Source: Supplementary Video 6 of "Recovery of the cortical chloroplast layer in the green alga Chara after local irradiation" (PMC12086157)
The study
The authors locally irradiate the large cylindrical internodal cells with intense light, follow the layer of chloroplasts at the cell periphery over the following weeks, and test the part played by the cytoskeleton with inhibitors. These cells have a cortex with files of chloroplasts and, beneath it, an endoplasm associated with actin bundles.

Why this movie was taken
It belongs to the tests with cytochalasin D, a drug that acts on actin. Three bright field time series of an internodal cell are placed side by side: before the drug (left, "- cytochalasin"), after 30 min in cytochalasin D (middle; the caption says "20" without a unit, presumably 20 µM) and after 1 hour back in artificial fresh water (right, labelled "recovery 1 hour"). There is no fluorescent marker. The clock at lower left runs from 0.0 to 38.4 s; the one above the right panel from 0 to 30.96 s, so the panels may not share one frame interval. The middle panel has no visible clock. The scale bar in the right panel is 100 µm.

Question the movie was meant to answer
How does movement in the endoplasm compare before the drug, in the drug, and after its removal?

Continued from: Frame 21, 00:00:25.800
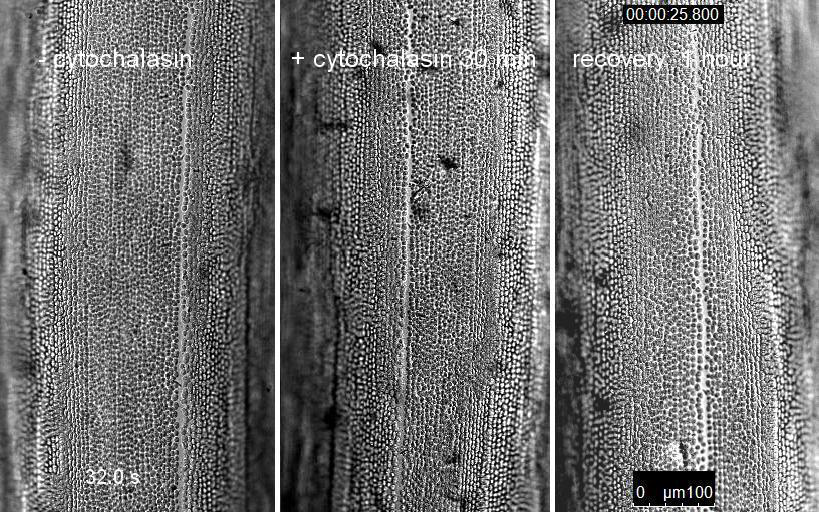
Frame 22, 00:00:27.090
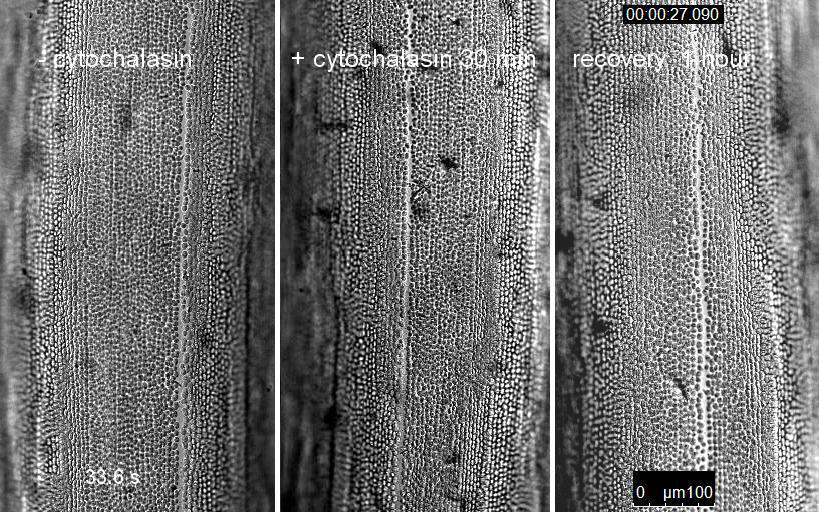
The recovered endoplasm keeps streaming, and the new cargo beside the neutral line now shows its speed and shape. The body that looked bright and refractile about 30 µm out has probably become a dark, oblique aggregate, travelling at roughly 62 µm/s with its outer end leading, as shear would orient it. Its change of form makes that speed approximate. My earlier idea of a distinct refractile inclusion is weakened, since turning or a change in depth could have altered how it bent the light. Across the line, another dark aggregate, elongated along the cell axis, has entered the opposing stream about 40 µm out, partly hidden by the panel label.

On the cell's flank, dark bodies about 125 µm out again advance together at 73 to 75 µm/s, as expected if neighbouring cargo is carried by one coherent stream driven by myosin rather than by separate runs.

The blurred patches still lag at about 30 µm/s in both conditions, while the untreated cell's body across the line continues the opposite way at about 54 µm/s. In cytochalasin, only the slow creep is seen, and all cortical files remain fixed.

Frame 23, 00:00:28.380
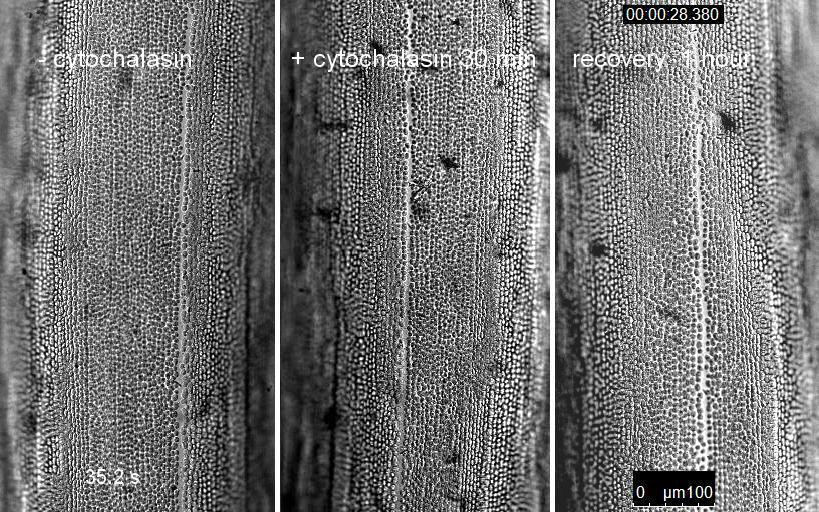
The recovered endoplasm keeps carrying cargo in both streams. Across the neutral line, the aggregate that entered behind the panel label has come clear of it, still about 40 µm out. It moved at roughly 68 µm/s while drawing into a compact clump, faster than the earlier tumbling bodies on that side.

On the other side, the oblique aggregate has probably become a fainter body that moved from roughly 30 to 40 µm out while advancing at about 64 µm/s. Faster flow farther out would fit, but this exceeds earlier cargo at that distance, and its long axis turned more crosswise rather than nearer the cell axis, opposite to the earlier tumbling. This makes simple shear rotation an incomplete explanation; sinking, a change of shape or mistaken identity remain possible. Three dark bodies on the flank, by contrast, keep their spacing at about 75 µm/s, as one coherent stream should.

The untreated cell's opposing cargo holds about 51 µm/s, and its blurred patch still lags near 30 µm/s. In cytochalasin, only the slow one-sided creep continues, and all cortical files remain fixed.

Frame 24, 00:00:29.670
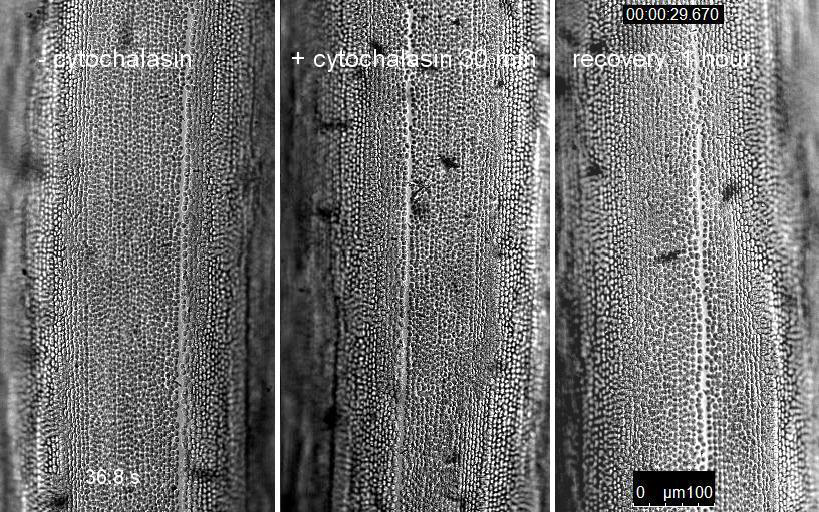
The recovered endoplasm keeps both streams moving, and the two sides now differ at a similar distance from the neutral line. The compact aggregate across the line keeps about 65 µm/s while staying some 40 µm out, whereas the oblique aggregate on the other side advances at only about 55 µm/s. Lateral position alone therefore does not set cargo speed; depth, or an uneven drive between streams, probably contributes. The lower value also suggests that this body's earlier 64 µm/s was inflated by its change of shape or by mistaken identity.

The two bodies differ in turning. The faster one goes from outer end leading to inner end leading, which rotation past the cell axis in shear could explain. The slower one darkens and now tilts with its inner end ahead, which simple shear does not readily explain.

Flank cargo moves together at about 74 µm/s, and the untreated cell's opposing body, still changing shape, makes about 50 µm/s. In cytochalasin, no streaming has resumed, and all cortical files remain fixed.

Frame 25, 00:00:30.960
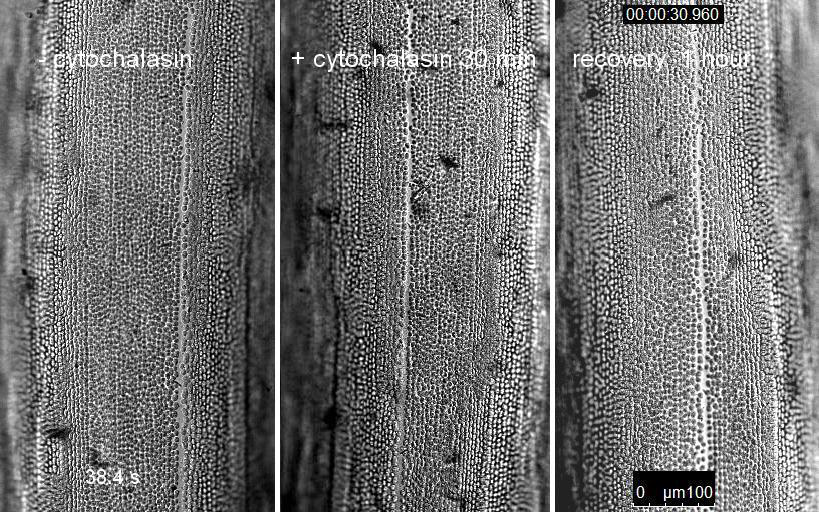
The recovered endoplasm streams both ways to the end of its clock, and the difference between its two sides persists. Across the neutral line, the compact aggregate stays about 40 µm out at roughly 65 to 70 µm/s while fading. The oblique body, at least as far out in the other stream, makes only about 55 µm/s. It keeps its tilt, inner end ahead, so shear is not visibly turning it here. It may lie where the flow is more uniform, or deeper. Flank cargo still reaches about 74 µm/s.

In the untreated cell, flank cargo moves at about 53 µm/s and another body enters nearby, so supply there continues too.

In cytochalasin, the body beside the line has crept about 13 µm in all, others on that side 3 to 6 µm the same way, and those on the other side hardly at all. No faster flow appears, and the cortical files remain fixed in all conditions. Together this fits a reversible loss of the actin tracks, or of their use by myosin, that spares chloroplast anchoring over this period. Actin itself is not seen, however, and the panels do not show how streaming stopped or restarted.

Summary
In the Chara internodal cell, endoplasm flows beneath an anchored cortex of chloroplast files. In other characean cells, myosin XI drives this flow along actin bundles of opposite polarity on either side of the neutral line.

Before the drug, both streams ran from the first frames to 38.4 s: dark bodies travelled at about 50–57 µm/s and fine granules at about 64 µm/s. In cytochalasin, this transport was absent throughout. Several bodies crept along the cell axis, by at most about 14 µm over the whole series, while the cortex stayed put.

After 1 hour of washout, both streams ran from 0 to 30.96 s. Early cargo beside the line moved at 15–35 µm/s, cargo 50–60 µm out at about 60 µm/s, and cargo about 130 µm out at about 75 µm/s. This fits shear between the streams, though later exceptions point to depth or uneven drive, and the untreated cell shows no such simple rise. Several aggregates turned as shear predicts, but not all. Chloroplast files kept their places in all three conditions.

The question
The movie answers it clearly for rapid streaming: it is present before the drug, stopped by 30 min in it, and restored in both directions after 1 hour. Between 0.0 and 8.0 s, an untreated body crosses most of the visible length, while the prominent drug-treated bodies shift by 2–3 µm at most (frames 00:00:00.000 and 00:00:06.450, continuing to 00:00:30.960). Recovered cargo moves throughout.

It answers only partly how complete the recovery is. Large cargo 30–40 µm from the line matches (about 51 µm/s before, 50–53 after), while flank cargo is faster after recovery (about 75 against 55). Chloroplasts stand about 15% farther apart along their files in the recovered panel, so magnification may differ and explain part of this gap. Few bodies were tracked, and clocks may differ too. Actin involvement is inferred from the drug, with no actin label or solvent control.

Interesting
1. One-sided creep in the drug. A dark body beside the neutral line moves steadily by about 13 µm between the first and last frames. Others on that side move 3–6 µm the same way, and those on the other side hardly at all. Because the chloroplasts do not shift, specimen drift is excluded. Surviving actin in one stream, or passive sap or endoplasm movement, could explain it. In other Chara cells, 100 µM cytochalasin D stopped streaming completely yet small particles still wiggled (PMC8211606). I am confident of the creep, not of its cause. Clocked particle tracking, a higher dose and labelled actin would test this.

2. A slow layer. Blurred patches moved at about 25–33 µm/s before the drug and after washout, half the speed of sharper cargo (00:00:16.770, 00:00:25.800). They may lie deeper, perhaps in sap, whose motion falls off with distance from the cytoplasm in characean cells (PMC4958633). In the study's Video 1, a blurred body also moves at about half its neighbours' speed and shows little chlorophyll signal, as expected if it lies outside the fluorescence focal plane or is not a chloroplast. I am confident of the slow speed, less so of the depth. Confocal velocity profiles with tracer beads would decide.

3. What the dark bodies are, and whether the drug adds to them. In Video 1, many moving dark bodies coincide with chlorophyll fluorescence, so some here may be chloroplasts loose in the endoplasm. Dark clumps look more numerous in the drug, and moving dark material covers about twice the area after washout as before. Arrest may let organelles clump. Confidence is low: the fields may differ, and a clump also changes shape beside the neutral line in Video 1, whose caption mentions no drug. Following one field before, during and hours after the drug, with chlorophyll imaging and solvent controls, would test it.

